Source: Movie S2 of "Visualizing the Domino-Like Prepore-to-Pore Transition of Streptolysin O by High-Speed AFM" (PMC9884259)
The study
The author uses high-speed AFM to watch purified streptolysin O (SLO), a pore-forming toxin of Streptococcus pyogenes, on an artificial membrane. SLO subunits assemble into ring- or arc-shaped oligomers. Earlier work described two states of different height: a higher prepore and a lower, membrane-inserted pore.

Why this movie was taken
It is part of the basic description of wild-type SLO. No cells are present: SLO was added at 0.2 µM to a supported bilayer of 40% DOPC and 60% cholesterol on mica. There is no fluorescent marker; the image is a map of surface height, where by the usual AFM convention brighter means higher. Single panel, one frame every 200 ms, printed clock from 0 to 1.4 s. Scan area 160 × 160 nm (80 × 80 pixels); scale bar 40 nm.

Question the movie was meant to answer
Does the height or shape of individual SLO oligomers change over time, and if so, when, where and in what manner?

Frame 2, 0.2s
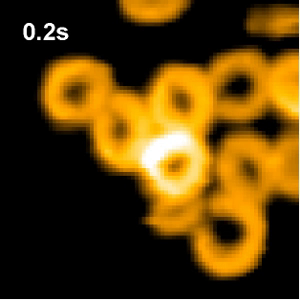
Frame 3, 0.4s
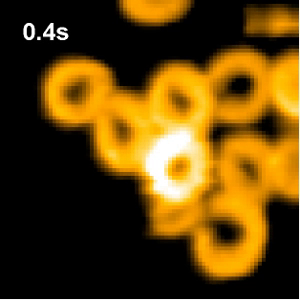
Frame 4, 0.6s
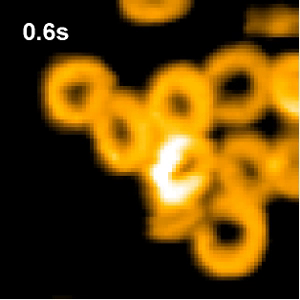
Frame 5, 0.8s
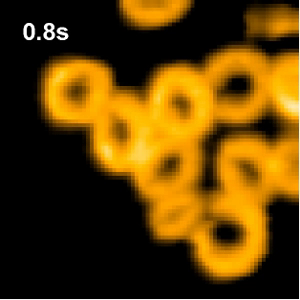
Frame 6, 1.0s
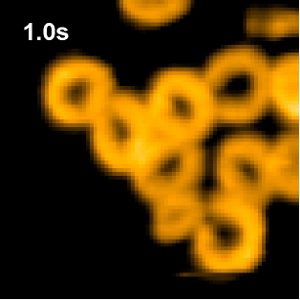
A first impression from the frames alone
One oligomer is part tall and part low before the whole rim is low. Seen: the rim is tall all round at 0.4 s. At 0.6 s about a quarter of it is at neighbour height while the rest forms a tall C. At 0.8 s all of it is low, and it stays low to 1.4 s. Known: domain 2 collapse lowers the complex in this toxin family and is often treated as concerted. Inference: prepore-height and pore-height subunits can briefly share one oligomer, so collapse spreads in stages. Low and high rim share the same scan lines, so a whole ring switching mid-scan does not explain the C. Only one frame shows the state, so a short tilt remains possible.

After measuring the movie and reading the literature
Toxin ring collapses sector by sector
One streptolysin O ring is caught in a single frame with about a quarter of its rim already lowered while most of the rest still stands tall, 0.2 s before the whole ring is low; the source paper reports this same event as domino-like collapse.

Streptolysin O rings stand tall as prepores and drop when they become pores. Was one ring caught half-way?

In this movie, yes: one ring, in one frame. At 0-0.4 s every sector of its rim is well above the neighbouring pores (green value at least 219, against about 150-168). At 0.6 s the right and upper-right quarter has dropped to 164-198, with graded flanks, while the left half is at the display ceiling. At 0.8 s the mean is 171, then 160-161 to the end, apart from a bump beside a neighbour.

The test the first reader asked for came out against us. With clipping allowed for, a tilted ring fits the 0.6 s frame slightly better than two levels. Calibrated height and retrace are not available. The low sector is also 10-20 units above its later level, so it may be only partly lowered. Other evidence favours partial collapse. Tall and low limbs share scan lines, and the right limb is high, low and high again down the image, which excludes a whole ring dropping during the scan. The fitted tilt would exceed three times the prepore-to-pore step, though that figure extrapolates above clipping. The ring then stays low.

The other movies carry most of the weight. Five of six transitioning rings, in four of five movies, show tall and low parts together. The clearest is S5: one side at 84-100 and the other at about 120-138 for five frames, unclipped, matching that ring's own levels before and after. S6 collapses with no partial frame. These movies were selected by the author, and the paper says most oligomers change within one frame. Angular fits in S1 and S4 favour two levels, but also for intact rings, so they add little.

What is seen is uneven lowering. That low means inserted, the direction of spread in this ring, and the molecular cause are not tested here.

The finding is not new. The source paper calls the transition domino-like, its legend says the transition propagated along this oligomer, its text describes this uncut ring lowering in part, and Fig. 2b prints the 0.6 s frame. Figs 3-6 and S1 extend the same account. The nearest other result is the hand-over-hand collapse of perforin-2; suilysin work inferred a concerted change. The only unreported hint, a rise of the far side before collapse, is clipped, seen once here, and absent in S1, S5 and S6.

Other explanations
1. Rigid tilt of the whole ring at 0.6 s, about 9% alone. For: the fit in frame 4 and the rise of the left rim into clipping at 0.2-0.4 s. Against: the fitted tilt spans about 260 units peak to peak, over three times the prepore-pore difference of about 75 (though this relies on extrapolating above clipping); permanent lowering follows; S5 holds two levels for 1 s without clipping. Mild tilt or neighbour overlap added to partial collapse remains open.
2. Whole ring switching during the scan, under 3%. Against: tall and low limbs share lines, and the right limb is high, low, then high down the slow axis.
3. Tip or feedback artefact, or an open cut, about 4%. No retrace exists to test it. The low sector stays at 164 or above, not background, so no open gap is resolved. Tip force helping the collapse is untested; Fig. 5 shows deliberate strong force can trigger it.
4. Display clipping hides the height of the tall C but cannot create the low sector.

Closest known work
PMC9884259 (source, opened): same ring, same frames, same interpretation. Nothing of the main finding is left as new.
PMC9418332 (opened at passages): perforin-2, related protein; HS-AFM shows ring opening then clockwise hand-over-hand propagation at about 15 subunits/s. Differs in protein, acid trigger, ring breakage first and fixed direction.
PMC4841516 (opened at passages): listeriolysin O HS-AFM, 11.1 to 7.3 nm; insertion at about 2 nm/s (about 1 subunit/s), called cooperative; arcs, slower.
PMC4381977 (opened at passages): suilysin; infers a concerted change of subunits, from slower imaging (15 s to 4 min per frame).
PMC4714976 (opened at passages): perfringolysin O collapse under compression; no sector-wise collapse in the passages read.

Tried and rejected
- Sine-versus-step fit with clipping allowed for: in frame 4 it slightly favours tilt, against my reading.
- The same fit in S1 and S4: favours two levels in partial frames but equally in uniform rings, so not specific.
- Drift and repeated frames: none in the main movie.
- Absolute heights and retrace: not available (no colour bar, clipped display).
- A rise of the far side as a general step: not seen in S1, S5 or S6.

